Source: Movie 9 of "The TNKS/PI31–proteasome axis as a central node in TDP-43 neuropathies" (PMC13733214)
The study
The authors use cultured cells and neurons, and mice carrying the ALS-linked human TDP-43-A315T mutation, to study proteasome activity and transport along axons, and whether the enzyme tankyrase (TNKS) and its partner PI31 play a part.

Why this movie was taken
It is one of four movies (9 to 12) of wild-type neurons given the TNKS inhibitor XAV939, for comparison with DMSO-treated wild-type and with mutant neurons. Primary motor neuron cultures from E12.5 mouse spinal cord (about 60% of cells carry a motor neuron marker) received 2 µM XAV939 for 15 h, then 1 µM MV151 for 1 h, and were filmed live at day 6 in vitro. Red is MV151, a fluorescent probe that binds the active sites of 20S proteasomes. Particles were tracked manually in Imaris; the thin coloured lines are probably these tracks, but their colours are not explained. Single panel; spinning-disc confocal; 0.5 s per frame; printed clock 0:00 to 3:00 (min:s). Scale bar 20 µm.

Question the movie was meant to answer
With TNKS inhibited, do labelled proteasomes move along the axons, and if so how many, how fast, how far and in which direction?

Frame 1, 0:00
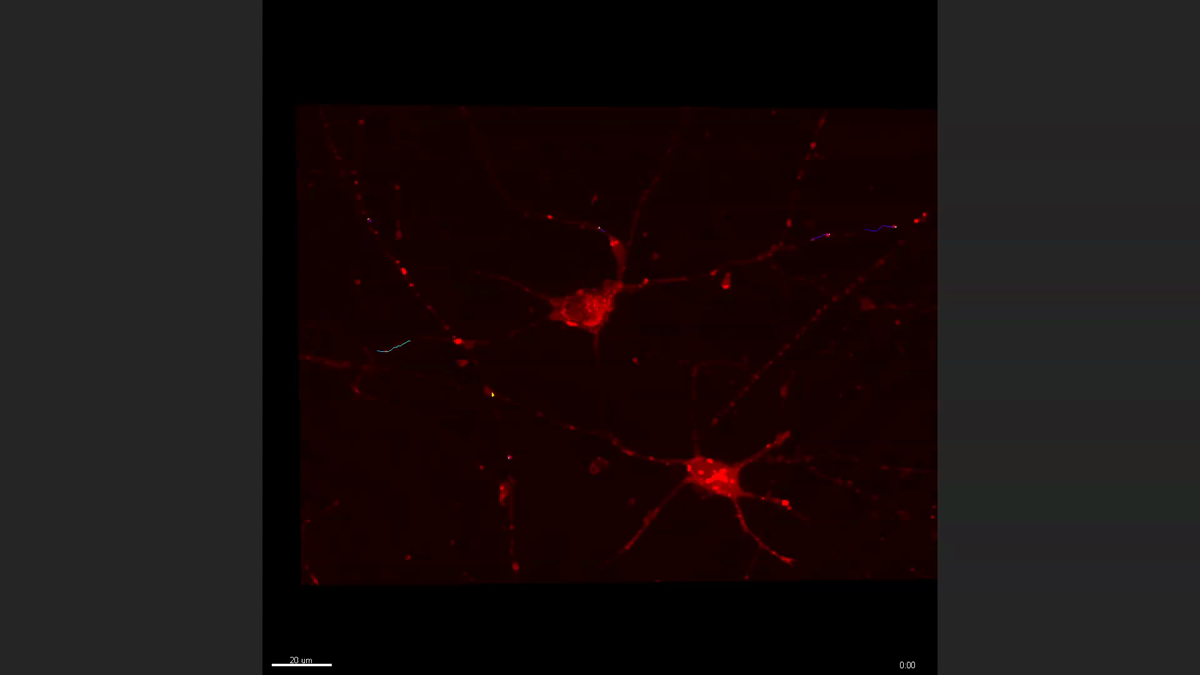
These wild-type spinal cord neurons carry active proteasomes from the cell body out into long, thin neurites. The 20S proteasome is the protease core that, with its regulatory caps, degrades ubiquitinated proteins. Distant axon segments need their own supply, and known routes include motor-driven transport along microtubules, kinesin generally moving cargo outward and dynein back toward the soma. In earlier work, PI31 acted as an adaptor linking proteasomes to dynein light chain, and TNKS could modify PI31 and alter its binding to the proteasome. XAV939 blocks TNKS, so the movie asks whether that coupling still supports movement.

MV151 labels two multipolar cell bodies most strongly, consistent with the soma holding much of the proteasome pool, with especially bright clumps in the lower neuron. Their neurites carry fainter label punctuated by bright spots, including beaded strings along long processes that are probably axons, though no axonal marker confirms this. Each spot is likely a cluster or a proteasome-loaded organelle, but probe trapped in lysosomes could look similar. Because MV151 also inhibits the sites it binds, it marks proteasomes that were active when labelled.

One frame cannot separate moving from parked particles. The few overlaid lines, probably tracks, suggest that some spots travel; direction must be judged relative to each particle's own soma.

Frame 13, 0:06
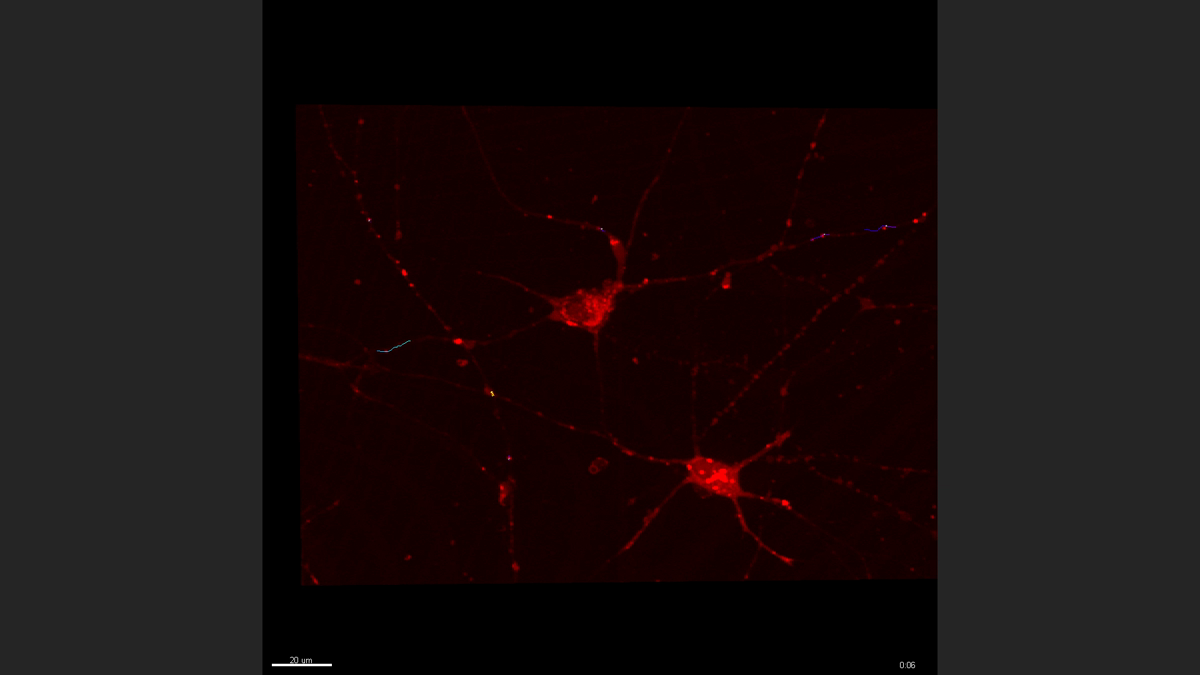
Most labelled proteasome clusters stay parked over these six seconds. The beaded string in the long left-hand process and the bright swellings along the other neurites keep their places, so these clusters are probably anchored, caught in stationary organelles, or between runs.

The clearest exceptions lie in the process running outward from the upper neuron. The outer tracked particle shifts about 3.5 µm along its line toward that soma, and the inner one about 1.5 to 2 µm the same way. That is roughly 0.6 and 0.3 µm/s, plausible for motor-driven transport with pauses. If the process belongs to the upper neuron, this is retrograde movement and dynein is the likely motor, so TNKS inhibition would not have abolished such transport. Two short steps cannot exclude back-and-forth motion, and neither cargo nor motor is identified.

The marked particle at the left-hand crossing only jitters. Faint neurites look more continuous now, but this is sharper image rendering, not new growth or proteasome delivery.

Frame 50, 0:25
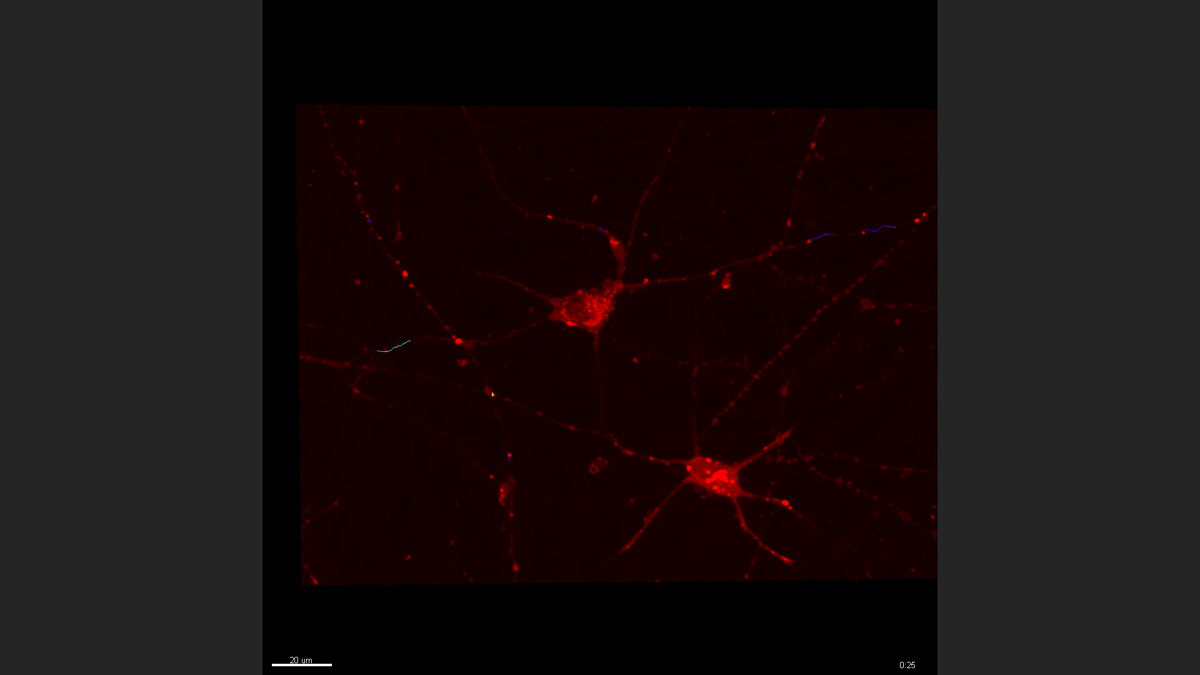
Two proteasome-labelled particles keep moving toward the upper neuron, which strengthens the earlier reading of directed retrograde transport, if that process is its axon or dendrite. Over 19 s the outer particle covers about 7 µm and the inner one about 5 µm, each ending near the soma-facing end of its track. Net speeds of roughly 0.4 and 0.25 µm/s, pauses included, are too directional to be easily explained by diffusion. Dynein is the probable motor in an axon; mixed microtubule polarity would make that less certain in a dendrite. Both slow after about 0:18, the inner one just where it meets a faint stationary spot.

Along the upper neurite, the tracked spot just outside the bright swelling creeps about 2 µm toward it and stays outside. Its marker ends at about 0:17, but the labelled cargo itself persists. Low in the descending neurite, a dim spot shifts about 3 µm toward the marked one above it.

Most other clusters remain parked, including those in the long beaded process and at the crossing. So with TNKS inhibited, a minority still travels, but only comparison with DMSO can show whether that fraction or speed has changed.

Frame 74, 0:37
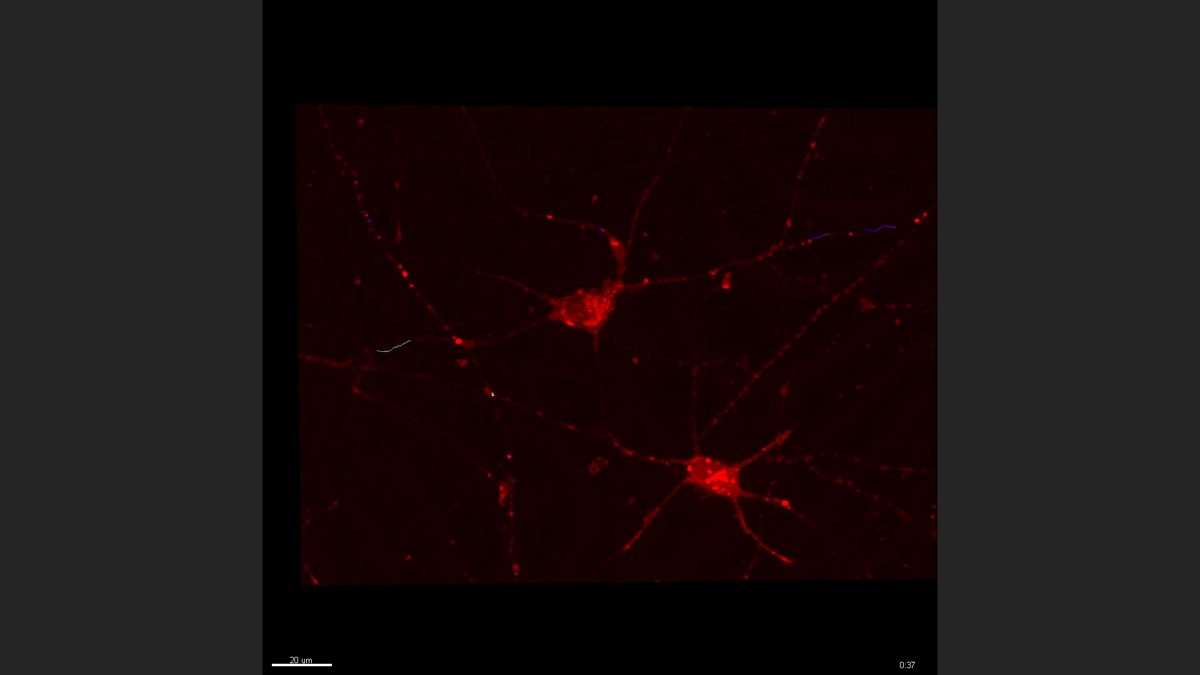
Movement toward the upper neuron continues, and the inner cargo now proves to be two. The outer proteasome-labelled particle keeps going, advancing about 4 µm past the soma-facing end of its marked path in these 12 s, or roughly 0.3 to 0.4 µm/s. It has held one direction since the start, which fits sustained engagement of a processive motor, still probably dynein. At the place where the inner particle met a stationary spot, two spots separate from about 0:33: one stays and the other moves roughly 2 to 2.5 µm closer to the soma. Either the inner cargo paused and moved on, or the spot it met was set in motion; the two cannot be told apart. Such pauses seem to be set at the individual cargo rather than by a general halt of transport.

A faint spot in the soma-near part of the same process appears to run outward by about 10 µm between 0:24 and 0:33, at about 1 µm/s or a little more. It is close to background, so this possible anterograde run is tentative.

In the long beaded process, a small cluster closes about 2 µm on the large one ahead of it, which stays parked. The clusters at the crossing and the spot in the descending neurite shift by under 1 µm. With TNKS inhibited, directed movement persists, in a minority of visible clusters.

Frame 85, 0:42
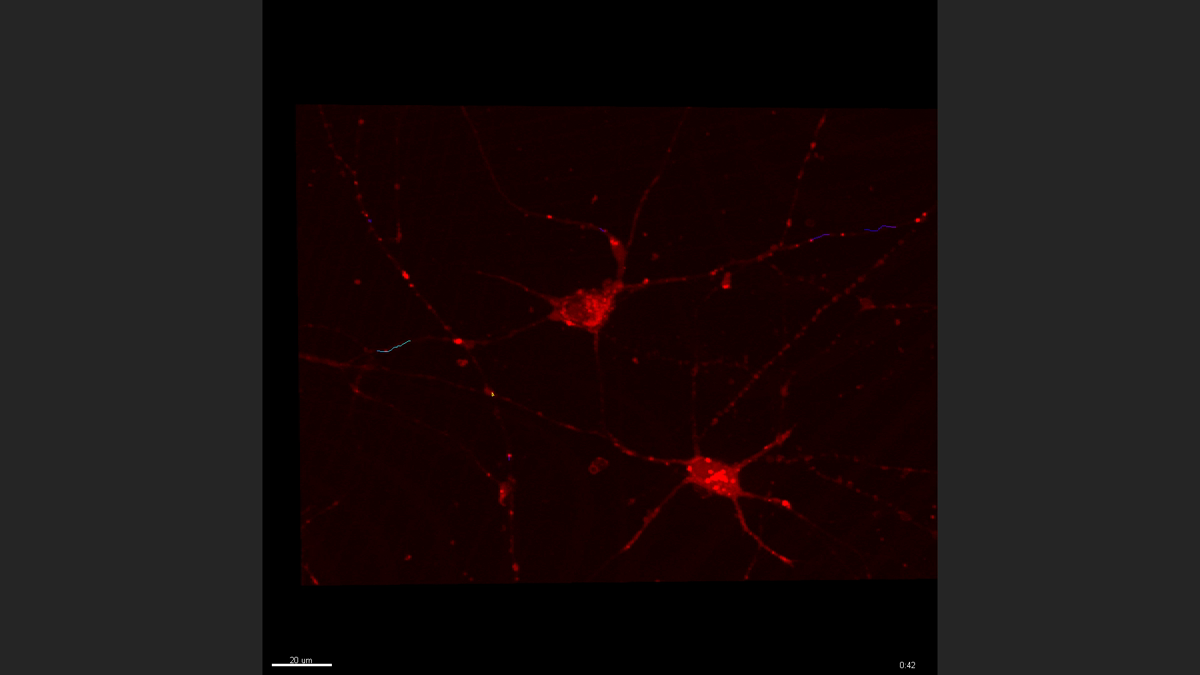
The outer proteasome-labelled cargo keeps its retrograde run going toward the upper neuron, moving about 3 µm in 5 s. At roughly 0.5 to 0.6 µm/s, this is slightly above its earlier average, though a distance this short leaves the speed uncertain. It has shown no net reversal in any interval since the start, which favours continued dynein-type pulling over a balanced tug-of-war with kinesin, assuming this process is an axon. TNKS inhibition has therefore not prevented sustained movement of this cargo.

Of the two spots that separated farther in, the leading one advances another 2 µm toward the soma, while the trailing one slips about 1 µm outward and partly returns. The place where they had been together is therefore not a barrier to every cargo. The outer cargo is closing on the trailing spot, now about 11 µm ahead.

In the beaded process, the small cluster completes its approach and is no longer separate from the large one, either fused or closely overlapping. The crossing, the descending neurite and the faint spot on the left-hand track show no clear displacement.

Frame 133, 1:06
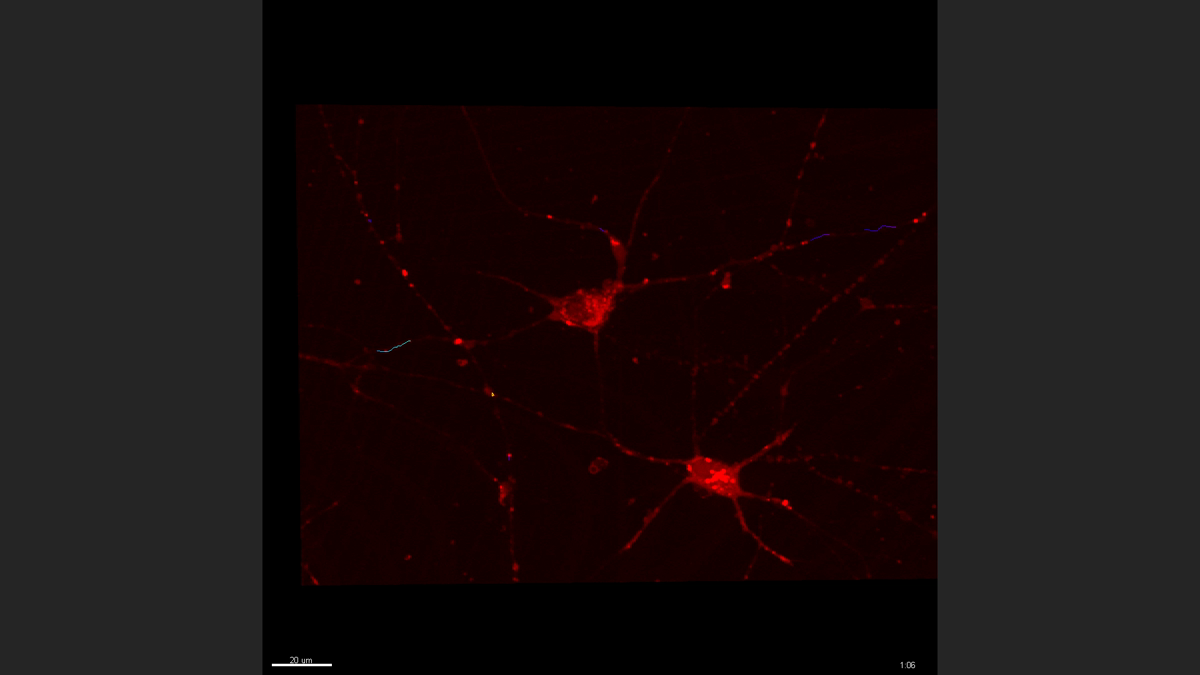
Cargoes now move in more than one neurite. Left of the crossing, the authors' marker follows a faint proteasome particle along its whole line, about 12 µm toward the crossing between 0:46 and 1:02, roughly 0.7 to 0.8 µm/s. A brighter spot lying on the same line stays parked. If this neurite leads on to the upper neuron, the run is inward, but its polarity is not shown.

In the process on the other side of that soma, the outer cargo covers about 13.5 µm at near 0.55 µm/s and catches the trailing inner spot, which has itself advanced about 3 µm. At 1:06 they touch but remain a two-part signal, so they have met without clearly merging. The leading inner spot moves about 3 µm farther and parks from about 0:54.

On the soma side of them, a faint spot moves outward about 12 µm over these 24 s, near 0.5 µm/s, and becomes easier to see as it goes. If the process is an axon, this is anterograde, and kinesin is the probable motor. Retrograde and anterograde cargoes would then share one process under TNKS inhibition.

The crossing, the descending neurite and the swelling beside the upper soma keep their clusters in place.

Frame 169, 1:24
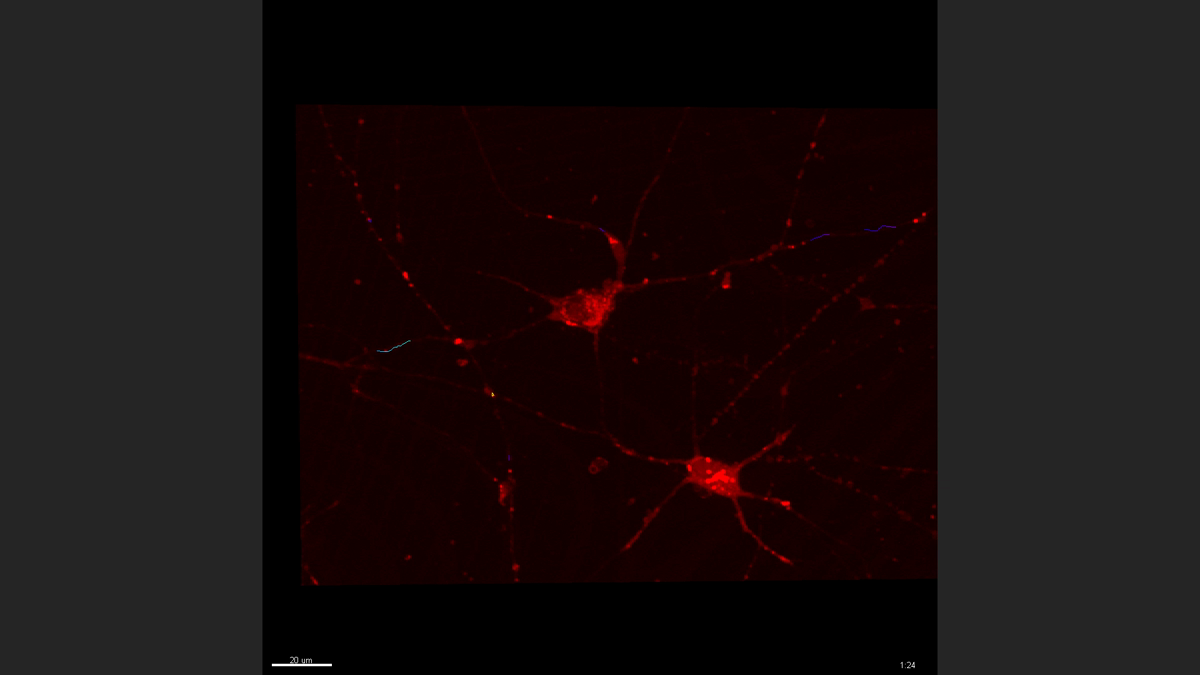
The tracked proteasome cluster in the descending neurite, which had only jittered in place, starts to travel. Between about 1:15 and 1:18 it shifts 3 to 4 µm away from the crossing, then creeps on, ending about 5 µm from where it had sat for over a minute. It dims while moving but remains a distinct spot, beyond the end of its short track. Long parking was therefore reversible here, and a motor probably engaged briefly; with no soma assigned, the direction cannot be called anterograde or retrograde.

In the process toward the upper neuron, the two cargoes that touched at 1:06 separate: one advances about 3.5 µm to the parked spot ahead while the other stays. Their meeting was thus not a permanent merger, and the place was not a barrier to both. Which cargo leads is unclear. The fainter outward-moving spot nearer the soma has turned and comes back about 1.5 µm inward, so this cargo can probably be moved in both directions.

The spot outside the swelling beside the upper soma is no longer separate from the swelling by 1:24. Clusters at the crossing and most beads in the long process remain parked, so with TNKS inhibited mobility is still limited to a few cargoes.

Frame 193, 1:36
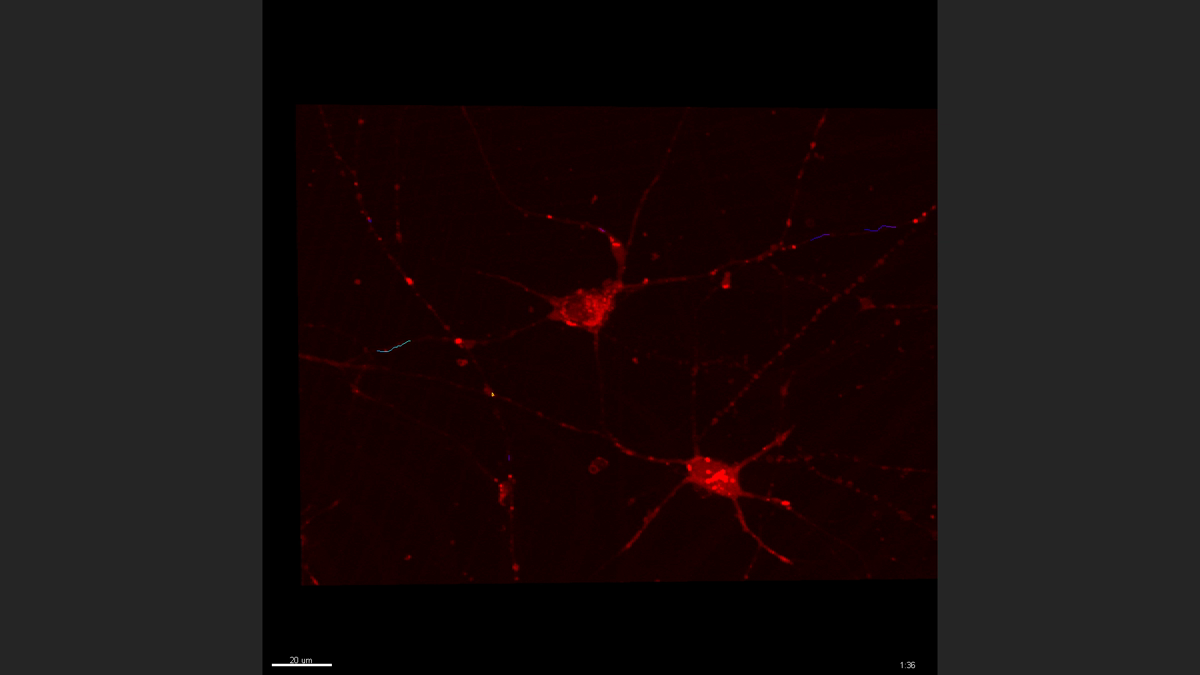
A large proteasome cluster in the long beaded process, parked until now, makes a short run toward the crossing. It holds still for most of this interval, then shifts roughly 2 µm in the last 4 s and joins or covers the smaller spot that lay just ahead, leaving one compact spot. That is about 0.5 µm/s, similar to the earlier moving cargo, so a motor probably engaged briefly. Fusion and close overlap cannot be told apart, and because this process has no clear soma, the run cannot be called retrograde or anterograde.

In the process toward the upper neuron, the trailing cargo first slips about 1 µm outward, then runs about 4 µm inward and catches the next one, so the two look like one bright spot at 1:36. A fainter cargo pulls 2 to 3 µm ahead of them toward the soma. In the descending neurite, the released cluster creeps 1 to 2 µm farther along.

Beside the upper soma, the bright material at the outer end of the swelling splits, and a spot moves 3 to 4 µm outward from it, possibly the one that had joined it at 1:24. Most other clusters stay parked: with TNKS inhibited, movement remains sparse and intermittent.

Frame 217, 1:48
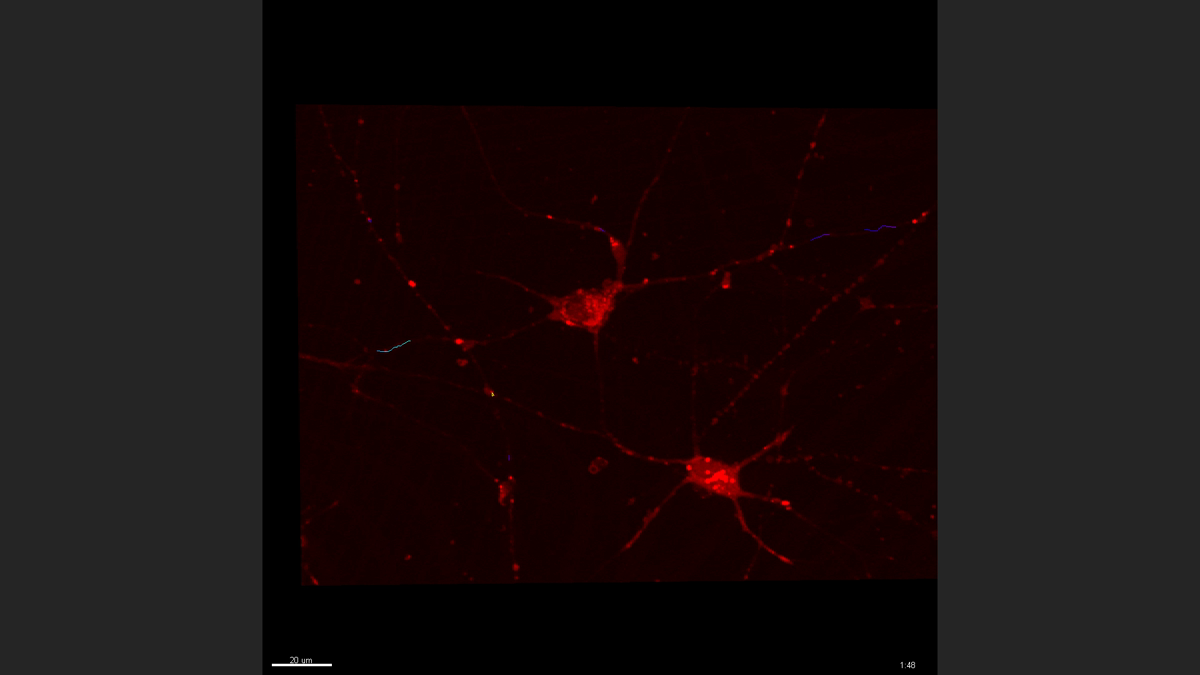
The large proteasome cluster in the long beaded process moves in bursts. It stays where its last run ended for about 8 s, then advances another 1 to 1.5 µm toward the crossing in the final 4 s. Two short runs in the same direction, separated by a pause, favour brief motor engagement over random jitter, although gentle drifting or pulling of the local neurite could add to so small a step. No distinct spot is left behind, so the smaller spot it met at 1:36 is probably travelling with it, but fusion and overlap still look the same.

In the process toward the upper neuron, the leading cargo breaks away and moves about 4 µm toward the soma, more than half of it in the last 3 s, while the bright spot behind it barely moves. Closer to the soma, the faint cargo that had turned back also advances about 3 µm inward. Both runs are retrograde if this is an axon. At the far end of the same process, a dim cargo has entered the field and moved several microns toward two parked clusters.

The spot that left the swelling beside the upper soma moves another 2 µm outward, and a small spot emerges from the crossing cluster. With TNKS inhibited, several cargoes can restart after pausing, though most remain parked.

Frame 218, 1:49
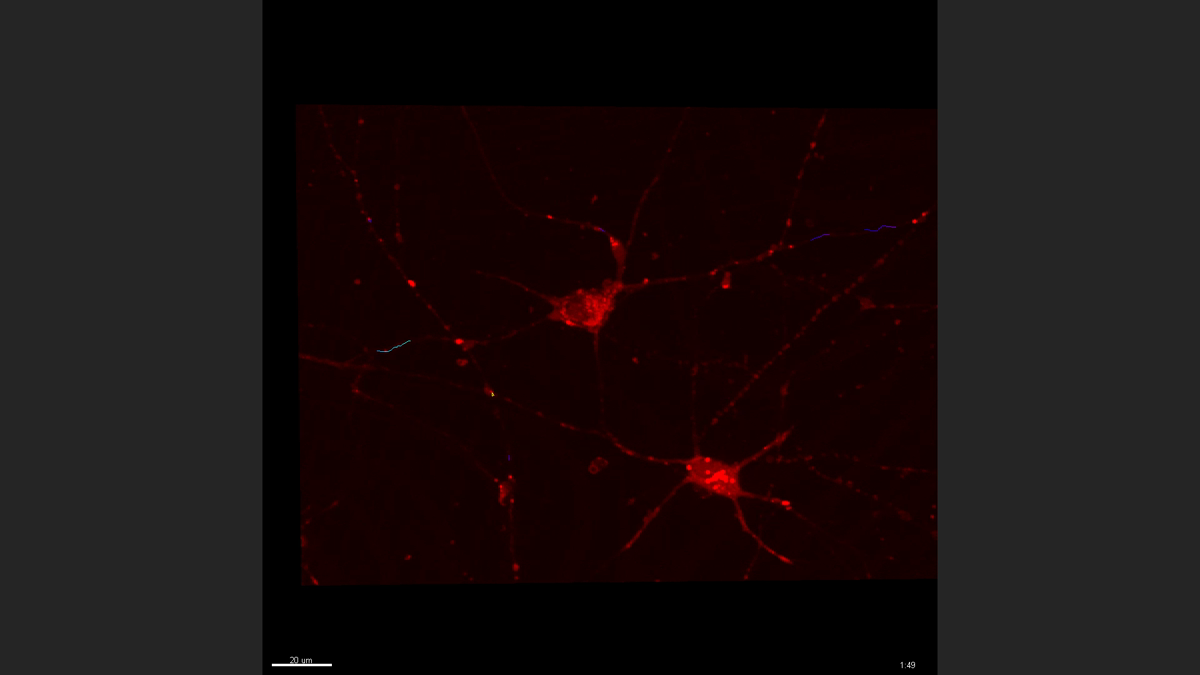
The labelled proteasomes show no clear displacement over this single second. The large cluster in the long beaded process sits where its second short run left it, so that burst has probably paused again. A cargo at its earlier speed of about 0.5 µm/s would shift only about half a micron here, close to what can be resolved. The leading cargo in the process toward the upper neuron shifts by about that much, so it may still be moving.

The faint spot on the track left of the crossing, the clusters at the crossing and in the descending neurite, and the swelling beside the upper soma all hold their places. Slight differences in how crisp the neurites look are image rendering, not redistribution of proteasomes. So brief an interval adds nothing about the effect of TNKS inhibition.

